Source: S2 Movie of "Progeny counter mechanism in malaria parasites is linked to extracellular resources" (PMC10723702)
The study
The authors film single live malaria parasites (Plasmodium falciparum and Plasmodium knowlesi) growing in cultured red blood cells, using super-resolution time-lapse microscopy, to study what sets the number of daughter cells a parasite makes.

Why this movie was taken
It is part of the basic description of parasite multiplication, here in P. knowlesi strain A1-H.1 in normal culture medium. The parasites carry an episomal plasmid expressing P. knowlesi histone 2B tagged with GFP, which labels nuclear chromatin. Left panel: GFP alone (grey). Right panel: the same field in brightfield, showing red blood cells, with GFP overlaid in green. Each frame is an Airyscan-processed maximum intensity projection of 20 slices, 0.36 µm apart. Frames are 30 min apart for 13.5 h; the printed clock runs from 00:00 to 13:30 h. Image size is given as 12 x 12 µm (presumably each panel); no scale bar is visible in the first and last frames.

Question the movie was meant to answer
How do the number, arrangement and appearance of the parasite's nuclei, and the infected red blood cell, change over time, and when?

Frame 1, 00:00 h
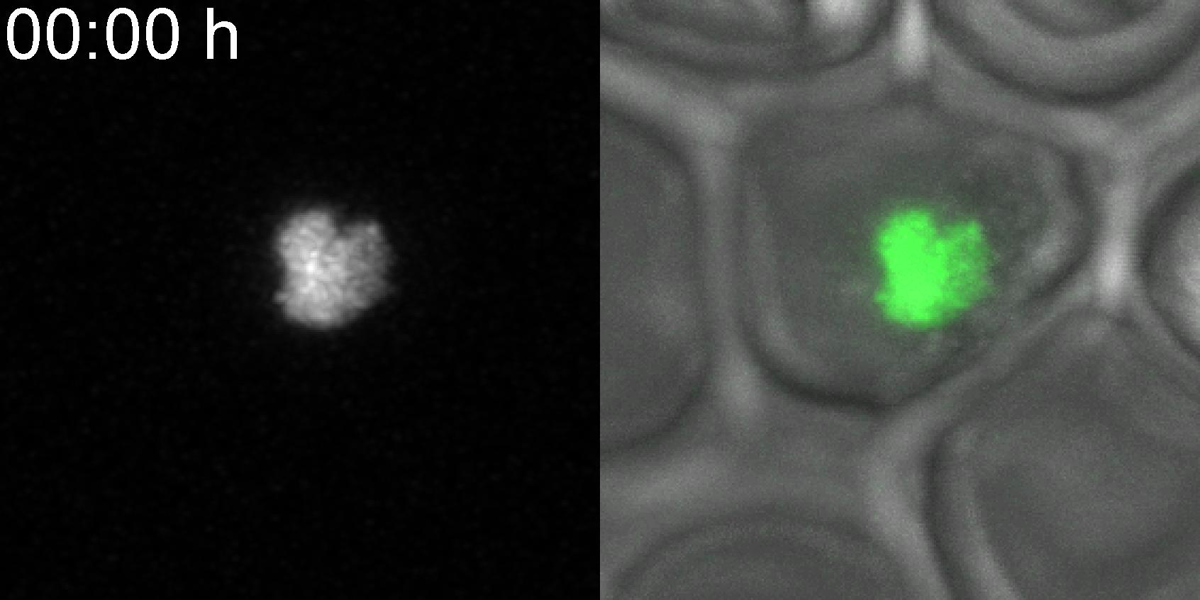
A single *P. knowlesi* parasite is living inside a red blood cell, and its chromatin still forms one mass. The host has no nucleus, so the H2B-GFP signal reports parasite chromatin only; the parasite's cytoplasm and membranes are unlabelled. Brightfield shows granular parasite material beside the chromatin, but the parasite's outline is hard to make out.

From other work, the parasite lies in a vacuole and digests host haemoglobin, and *Plasmodium* multiplies by schizogony: after the trophozoite stage, rounds of DNA replication and closed mitosis, with the nuclear envelope intact, place many nuclei in a shared cytoplasm. These nuclei often divide out of step. A final segmentation step then packages each into a merozoite, and the host cell ruptures to release them. Filming one parasite lets the authors time these divisions and count the nuclei that will set the number of daughters.

Here the chromatin mass is about 2.3 µm across, taking the panel as 12 µm wide, and lobed, with a cleft on one side. It is probably one large trophozoite nucleus at or near the start of schizogony, perhaps already replicating or entering its first division. Two touching nuclei could look the same, because the projection collapses depth. The host membrane is intact, its angular outline probably reflecting crowding by neighbouring red cells.

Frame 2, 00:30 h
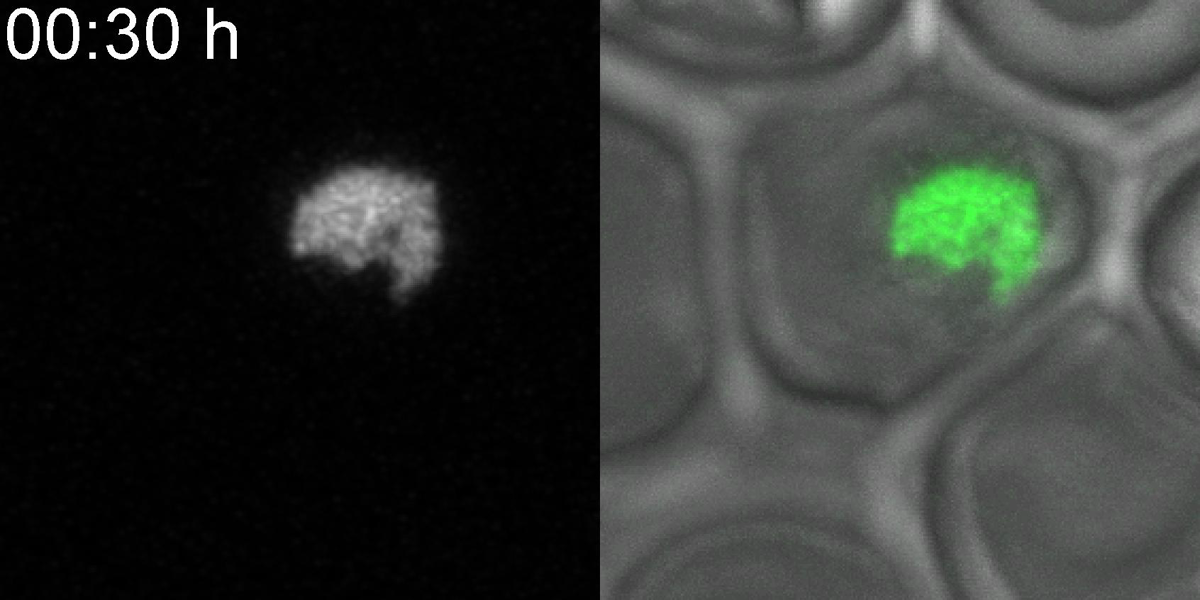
The nucleus has been reshaped and moved within the parasite's host cell, but it has not divided. The H2B-GFP chromatin went from a compact lobed mass to a broad cap about 3 µm across, still continuous, with a hooked arm along one side. It now lies roughly 1 µm closer to the host membrane, while the red cell's outline barely changed, so the shift belongs to the parasite or its nucleus and not to host drift.

The cleft now opens on the opposite side, so the nucleus has rotated or been remoulded. That makes the earlier cleft weak evidence for a division plane, though two overlapping nuclei remain possible. The cap is probably bending around an unlabelled neighbour, perhaps the food vacuole, or following a shape change of the whole parasite. The small dim patch inside could be nucleolus or a fold.

The chromatin stays diffuse and mottled, which does not rule out mitosis, because *Plasmodium* chromosomes are known not to condense strongly.

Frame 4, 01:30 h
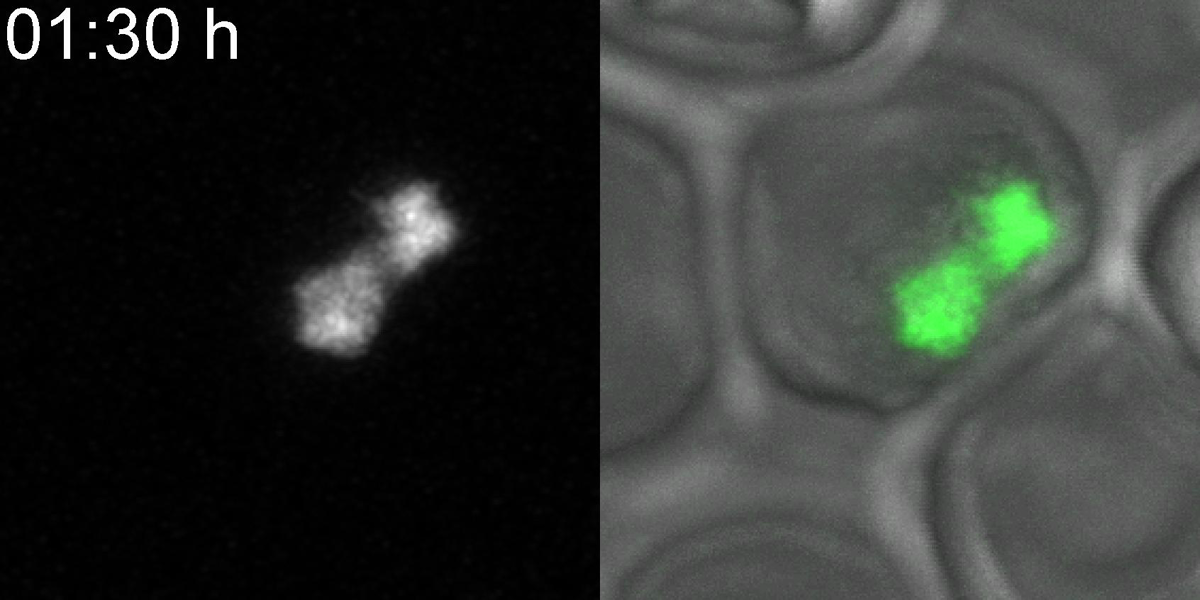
The parasite has separated its chromatin into two masses, which is most likely its first nuclear division in this movie. At 01:00 h the H2B-GFP still formed one cap, brighter on the side facing the host membrane. By 01:30 h it is a dumbbell, its lobes centred about 2.3 µm apart and joined by a dim neck, so the separation took less than about 30 min.

In *Plasmodium*, an intranuclear spindle is known to pull replicated chromosomes apart inside an intact envelope. Here that spindle probably elongated along the dumbbell's axis. The neck may be trailing chromatin or just touching edges, so nuclear fission may be incomplete. The lobes look unequal, but a tilted nucleus projected flat could cause this without unequal DNA.

Splitting from one continuous cap favours a single starting nucleus, replicated beforehand, though two overlapping nuclei moving apart is not excluded. The host cell looks unchanged.

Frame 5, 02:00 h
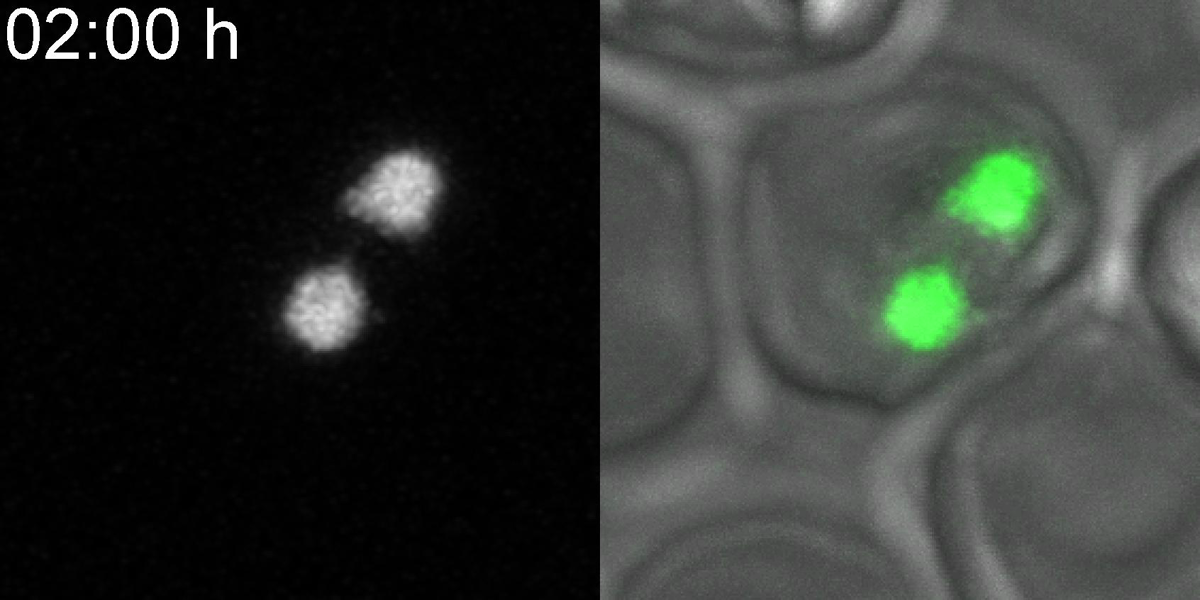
The parasite has completed the chromatin separation and now holds two distinct nuclear masses. The dim neck is gone, leaving a gap of roughly 0.6 µm, and the centres have moved from about 2.3 to 2.8 µm apart, mostly through displacement of the nucleus nearer the host membrane. The neck was therefore probably trailing chromatin that has since been drawn into the daughters. Nuclear fission has probably finished too, although the envelope is unlabelled and a chromatin-free bridge would be invisible.

Both masses have become rounder and more evenly filled, about 1.6 µm across, as expected if spindle forces have relaxed and chromatin has spread through each nucleus. Their now similar sizes weaken the earlier impression of unequal lobes and fit equal partitioning. One nucleus keeps a small side protrusion that does not point straight at its sister, so it may be a lagging bulge or local deformation.

The red cell remains intact and shows no cleavage between the nuclei, consistent with nuclear division without cell division.

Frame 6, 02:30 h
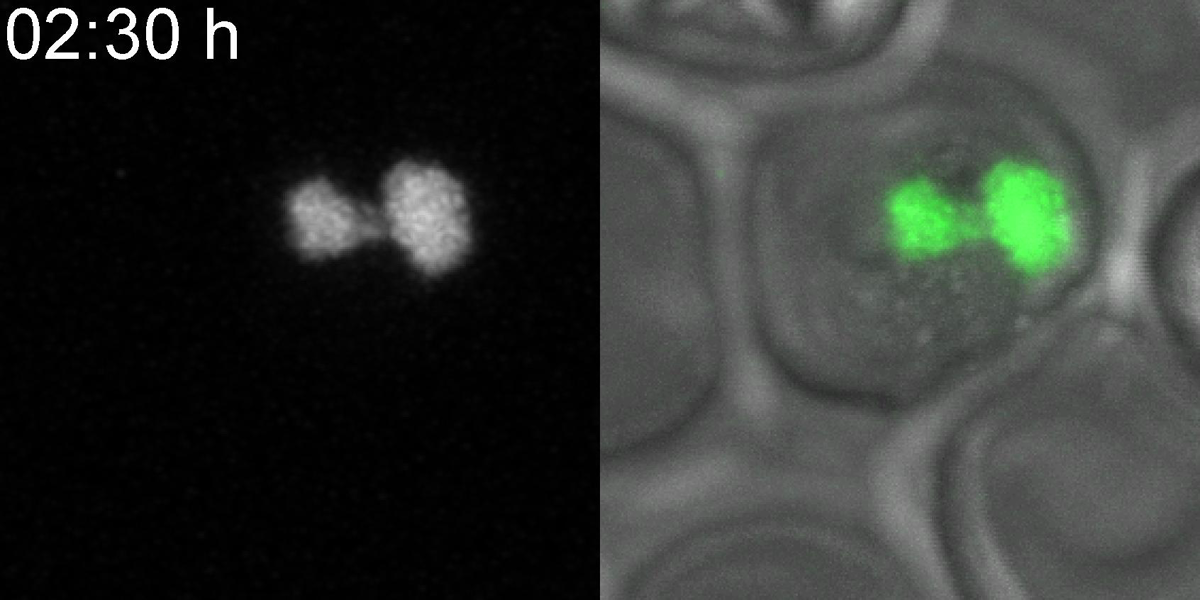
The parasite's two nuclei have swung around each other and moved closer, still with no new division. Their centres are now about 2.1 µm apart, down from 2.8 µm, and their axis has turned by roughly 55°, mostly through movement of the inner nucleus if the nearest positions are matched. The red cell's outline barely changed, so the parasite's contents, or the whole parasite, probably shifted within it.

A dim H2B-GFP bridge now spans the gap. My earlier view that fission was probably complete is therefore uncertain: a thin nuclear connection may have persisted below detection. Alternatively, a protrusion from one nucleus overlaps its neighbour in projection.

The nuclei also look unequal again. The one by the host membrane is about 1.8 by 2.3 µm, elongated across the bridge, while its partner is smaller and dimmer. It could be growing or replicating ahead of its sister, but a tilt in this flattened view is just as plausible, so asynchrony is not yet shown.

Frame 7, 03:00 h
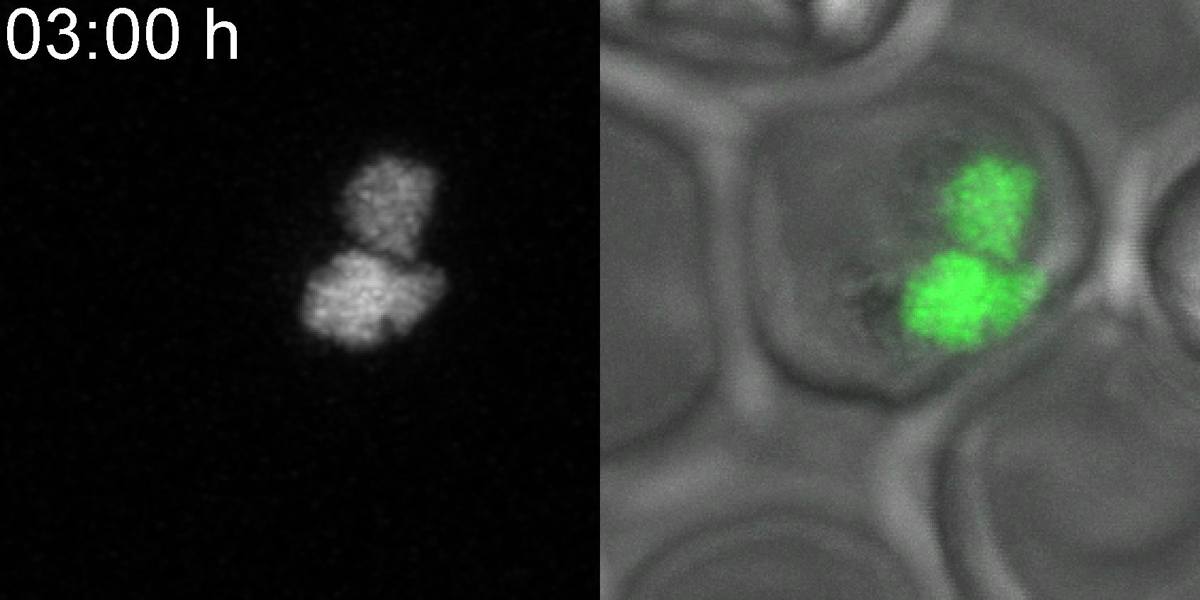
The parasite's two nuclei have turned around each other again, and one may be preparing to divide before its sister. Their axis has rotated by roughly 75° while the centres stay about 2 µm apart and the host outline is unchanged, so the nuclei or the whole parasite are moving inside the red cell. With positions changing this much in 30 min, I cannot say which nucleus is which.

The H2B-GFP bridge is gone and a narrow dark line separates the masses. This favours separate nuclei, with the bridge perhaps a transient protrusion or overlap, but a remaining thin connection is not excluded.

The brighter nucleus is now about 2.9 µm long, with a dimmer side lobe and a notch between the parts. It may have replicated and begun separating its chromatin, which would be out-of-step division, though folding or tilt could look alike. Its sister, about 2 µm across, is dimmer and shows no comparable split. Two nuclei remains the safest count.

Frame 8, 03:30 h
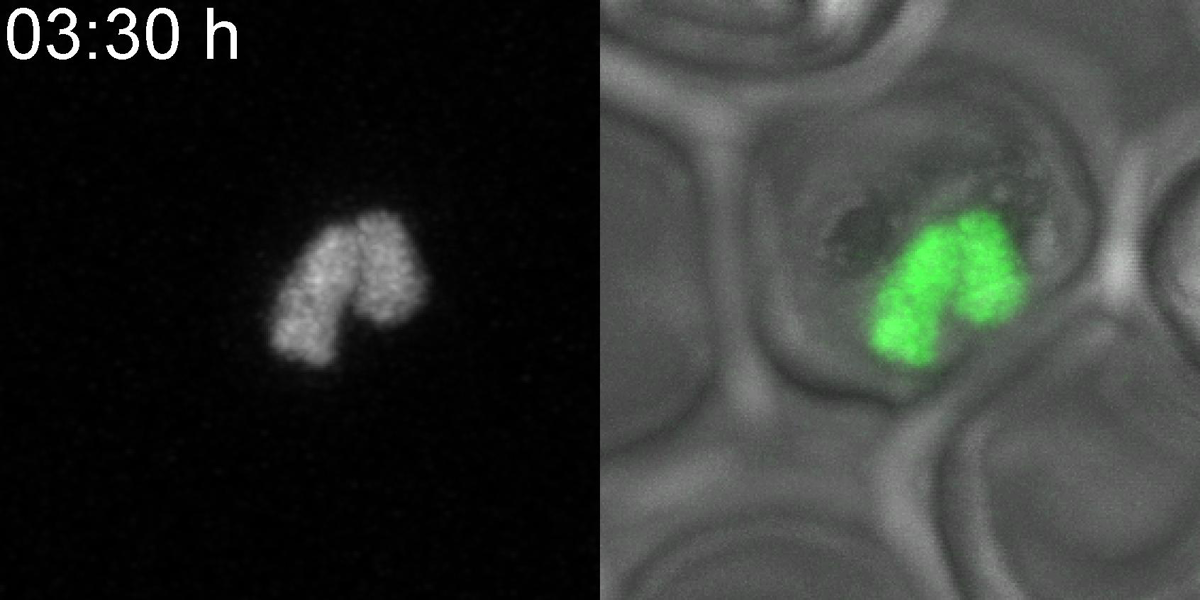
The parasite still holds two main nuclei, now rearranged side by side, and neither has visibly divided. Both chromatin masses have become elongated, about 2.9 by 1.2 µm and 2.3 by 1.3 µm, and they meet at one end to form a V. The line between their centres has turned by roughly 60°. Granular parasite material and a dark patch, probably haemozoin in the food vacuole, have also shifted while the host outline held still, so the whole parasite is probably turning or deforming and carrying its nuclei along.

H2B-GFP brightness is now similar in the two nuclei, and the notched, dim side lobe did not become a separate mass. That weakens my earlier suggestion that one nucleus was dividing ahead of its sister; tilt or folding may have created the difference. The longer nucleus has a slight waist, so elongation before a second mitosis is possible, but flattened nuclei seen edge-on would look alike. Their contact end could hide a remaining connection.

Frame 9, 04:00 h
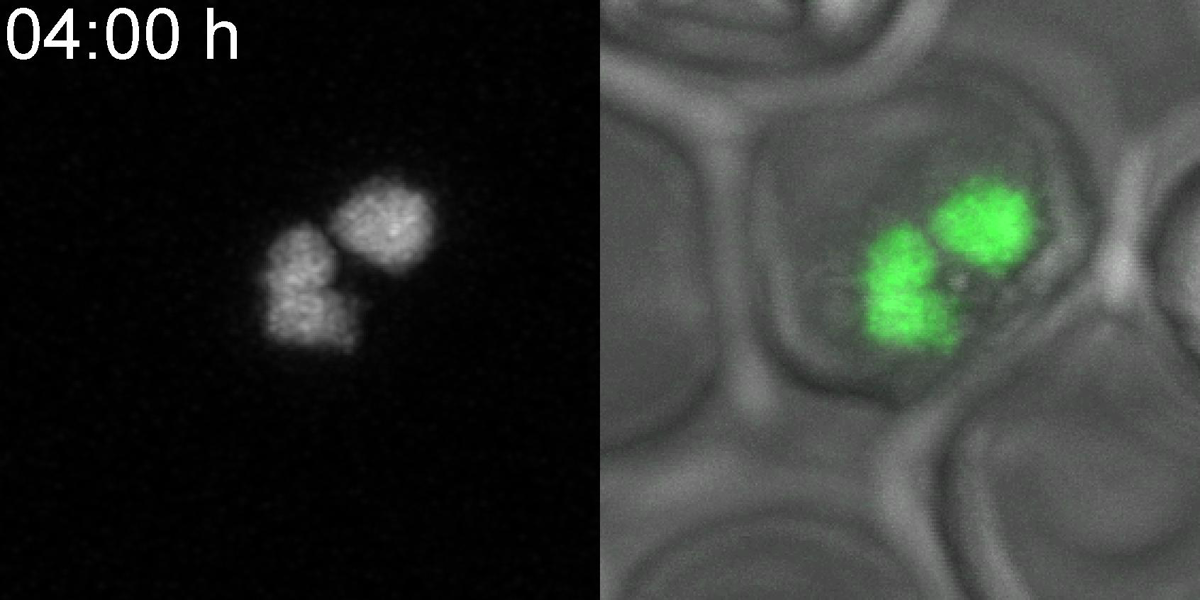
One of the parasite's two nuclei may be starting a second division, but the sign is weak and its sister shows none. If the nearest positions are matched, the longer nucleus has a slight waist between two broad lobes centred about 0.9 µm apart. The waist is only about a tenth to a fifth narrower than the lobes and almost as bright, whereas the neck at 01:30 h was about 40% narrower than its lobes and roughly half as bright. The nucleus has not lengthened (about 2.7 µm, from 2.9 µm), and the two nuclei carry similar shares of the projected H2B-GFP. Tilt or folding therefore explains the shape as well as early mitosis does, and the dim flap on one lobe fits folding. I count two nuclei.

The sister nucleus now looks rounded, about 2 µm across, and shows no split. It was probably a flattened nucleus seen edge-on that has turned or relaxed. A narrow dark gap has replaced the contact at the V, which favours two separate nuclei. The dark, probably haemozoin-containing patch has left its earlier place, so parasite contents are still moving within an unchanged host outline.

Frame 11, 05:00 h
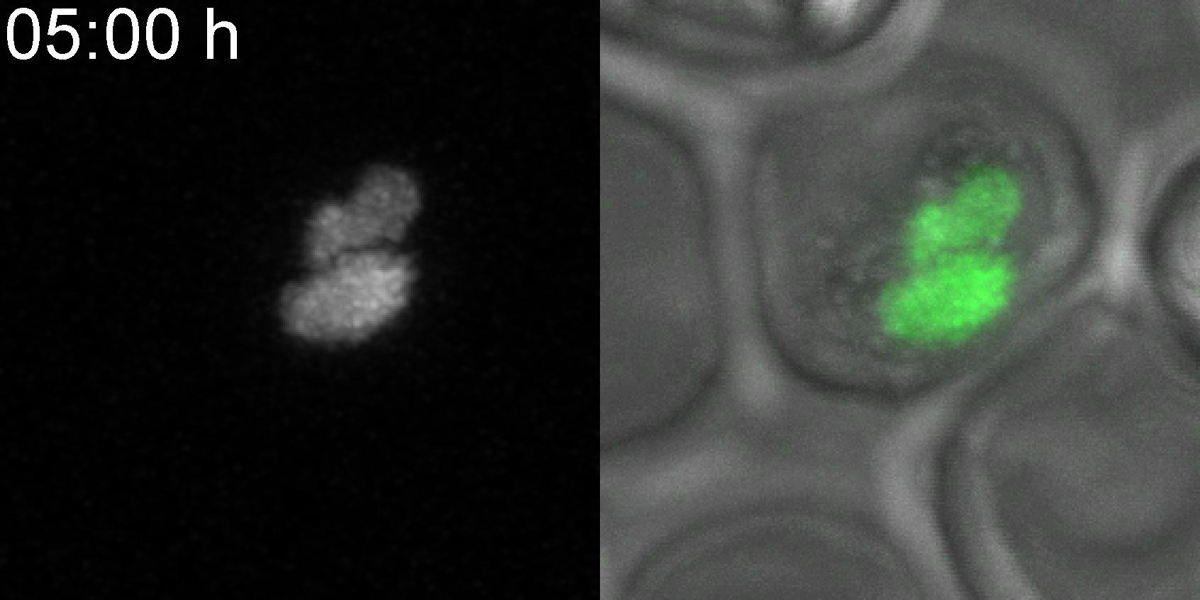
The parasite still holds two nuclei, and the slight waist seen in one of them at 04:00 h has not led to a third. At 04:30 h the H2B-GFP showed one compact, round mass and one irregular mass, with a dim band between them. By 05:00 h there are two elongated nuclei, about 2.8 and 2.9 µm long, lying side by side along a thin dark line. The first division separated its chromatin within about 30 min, so an hour without a split makes folding or tilt the better explanation for that waist; a stalled or slow mitosis is less likely. The dim band was probably a flattened nuclear flap or overlap, though a remaining connection between sisters is not excluded.

One nucleus is again two-lobed and dimmer, while the other is brighter and broader. With identities lost between frames, this cannot show which is replicating.

Granular parasite material now shows on both outer sides of the nuclei, within an unchanged host outline. Continued churning or rotation of the whole parasite probably reorients the nuclei.

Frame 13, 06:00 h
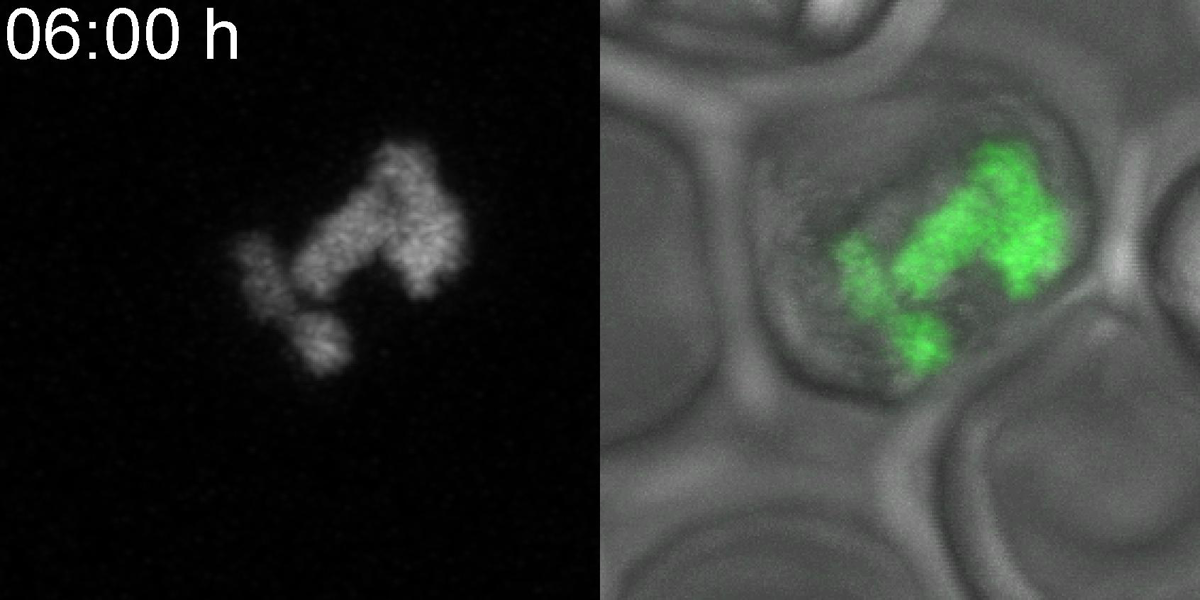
The parasite has probably begun its second round of nuclear division, with its nuclei going from two to about four. H2B-GFP showed three masses at 05:30 h, two compact and one dimmer strip between them. By 06:00 h there is a dim bar and a small mass about 1.2 µm across, plus two larger arms, each roughly 3 µm long, that meet at one end.

The passage through three masses suggests that the two nuclei divided out of step, perhaps less than 30 min apart. A fourth mass could have been hidden by overlap at 05:30 h, though. The two arms carry about four fifths of the projected H2B-GFP, roughly 47% and 32%, against about a tenth each for the bar and the small mass. That is a larger gap than tilt or flattening alone would readily produce, so each arm is probably a nucleus that has replicated again or is still dividing, or holds more than one nucleus. I count at least four chromatin masses, or three if the joined arms are one folded or dividing nucleus. Rearrangement obscures parentage.

The two-lobed nucleus at 05:00 h may already have been in mitosis.

The chromatin now spreads through more of the host cell, whose outline is unchanged, with no sign of cell division.

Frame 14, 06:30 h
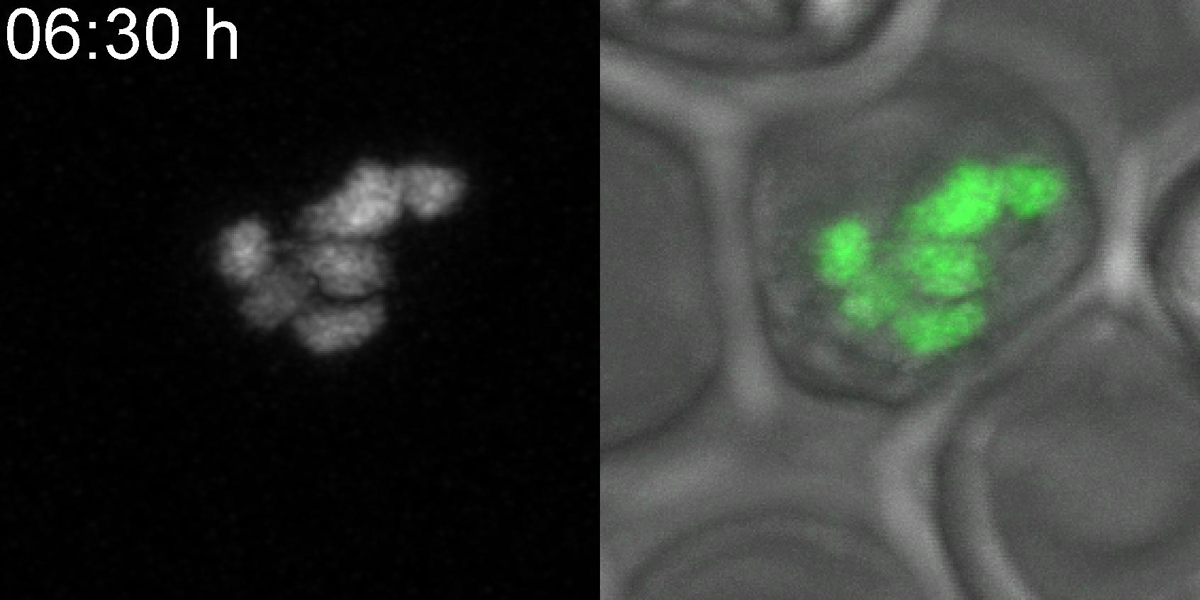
The parasite has gone from three or four nuclear masses to about six, so nuclei are multiplying while the cytoplasm stays shared. The two long arms of H2B-GFP chromatin seen at 06:00 h are gone, replaced by discrete masses mostly 1 to 2 µm across and separated by dark lines or shallow clefts. Each arm probably resolved into two nuclei, while the two smaller masses persisted undivided, though rearrangement hides the parentage. The arms may already have held separate, overlapping nuclei, so I may have undercounted at 06:00 h, and some of this gain may be unmasking.

Six is not a doubling of four, which favours out-of-step division, but nuclei stacked in depth could hide others. The largest, brightest mass, about 2.2 µm long with a dimmer shoulder, could be a nucleus that has replicated and not yet split, or two overlapping. The dimmest could be flattened or partly covered.

The host outline is unchanged, and no individual merozoites are visible.

